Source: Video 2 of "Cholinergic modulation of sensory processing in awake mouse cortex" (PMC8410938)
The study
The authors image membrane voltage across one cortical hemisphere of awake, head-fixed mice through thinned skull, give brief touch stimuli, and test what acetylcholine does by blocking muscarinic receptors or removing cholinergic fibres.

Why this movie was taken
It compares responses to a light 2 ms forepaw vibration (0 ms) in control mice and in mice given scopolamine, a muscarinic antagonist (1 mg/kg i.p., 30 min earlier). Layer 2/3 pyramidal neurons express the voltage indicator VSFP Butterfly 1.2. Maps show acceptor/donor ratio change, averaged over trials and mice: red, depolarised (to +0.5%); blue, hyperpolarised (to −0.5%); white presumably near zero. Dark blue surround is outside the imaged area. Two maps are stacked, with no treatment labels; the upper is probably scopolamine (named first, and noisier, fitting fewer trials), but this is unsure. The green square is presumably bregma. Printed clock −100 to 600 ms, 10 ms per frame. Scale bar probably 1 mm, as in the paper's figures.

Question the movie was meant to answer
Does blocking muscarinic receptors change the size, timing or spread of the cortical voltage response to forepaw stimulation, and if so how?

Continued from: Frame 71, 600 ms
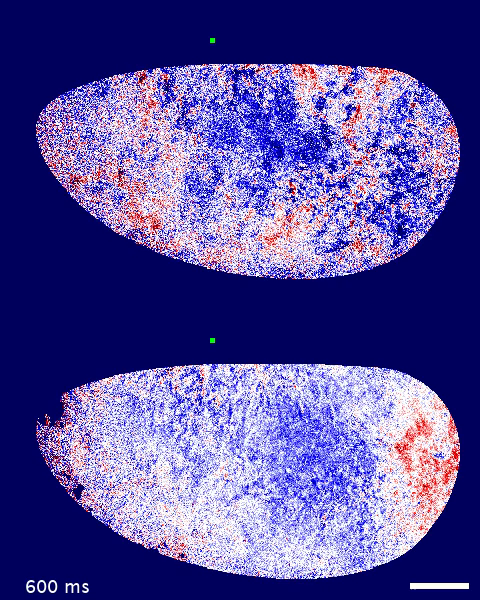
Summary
Forepaw touch reaches layer 2/3 of sensory cortex through the brainstem and thalamus. Recurrent excitation then probably amplifies it, and inhibition and fading drive end it. Before touch, the lower cortex (probably control) stays near zero, while the upper (probably scopolamine) drifts in broad patches. Depolarisation appears in the forepaw area of both maps at 20–30 ms. The lower response stays compact, plateaus at about 0.28% from 50 to 70 ms and is gone by about 140 ms. The upper one reaches at least 0.48% with clipping, extends frontomedially toward motor cortex, peaks near 70 ms and returns to zero around 150 ms.

The upper cortex then hyperpolarises widely (170–210 ms), depolarises in lateral frontal cortex (from about 250 ms, peaking near 390 ms) and behind bregma (about 400–500 ms), and ends with renewed central and posterior hyperpolarisation. The lower cortex shows only weak, lasting central hyperpolarisation and faint anterolateral depolarisation. Its posterior signal follows vessel-like branches, so blood-related changes probably contribute late. Both slow features recur in the paper's other maps.

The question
The movie answers partly. If the upper map is scopolamine, muscarinic block makes the early response at least 1.7 times larger and several times wider (about five times the area above 0.15% at 60 ms): frames from 50 to 100 ms show this. Onset is not visibly delayed at 20–30 ms, and both responses peak and return to zero at similar times; clipping hides the true peak and prevents comparing decay rates. Later hyperpolarisation (210 ms) and frontal depolarisation (400 ms) are also stronger, but this map drifted before touch (−20 ms), so their link to touch or drug is insecure. The paper's other forepaw maps peak at about 0.24–0.33% and resemble the lower map, which supports calling the upper one scopolamine. Missing treatment labels, unequal noise and the lack of statistics still leave the direction of the effect provisional.

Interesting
First, whisker cortex beside the forepaw area turns weakly hyperpolarised from about 70 ms in the lower map and in the paper's other forepaw maps. In the upper map it depolarises instead until about 90–110 ms and then hyperpolarises late. Muscarinic block may let excitation spread past surround inhibition, since acetylcholine is known to restrain intracortical connections through muscarinic receptors, although blocking them in monkey visual cortex did not increase lateral interactions (PMC8052350). Confidence is moderate for the sign difference, low for the mechanism. Paired forepaw and whisker stimuli, with interneuron recordings and local antagonist, would test it.

Second, the strongest hyperpolarisation at 210 ms in the upper map lies about 1.4 mm behind the former focus, not on it. The lower map and the paper's other maps, even after whisker touch, also develop a weaker central hyperpolarised zone behind bregma, so the place is not drug-specific, only its depth and early timing. Network-wide loss of excitation, slow GABA-B inhibition or a shared haemodynamic component could cause it. Confidence is moderate for the location, low for the mechanism. Whole-cell recordings at both sites, with local GABA-B block and haemodynamic controls, would test it.

Third, lateral frontal cortex and cortex behind bregma, probably retrosplenial, depolarise late in the upper map and in no other forepaw map at comparable strength. Touch-triggered movement, sensory-motor feedback or slow spontaneous waves could cause this. Confidence in a touch link is low. Sham trials, face and limb video, and single-trial phase analysis would separate these.

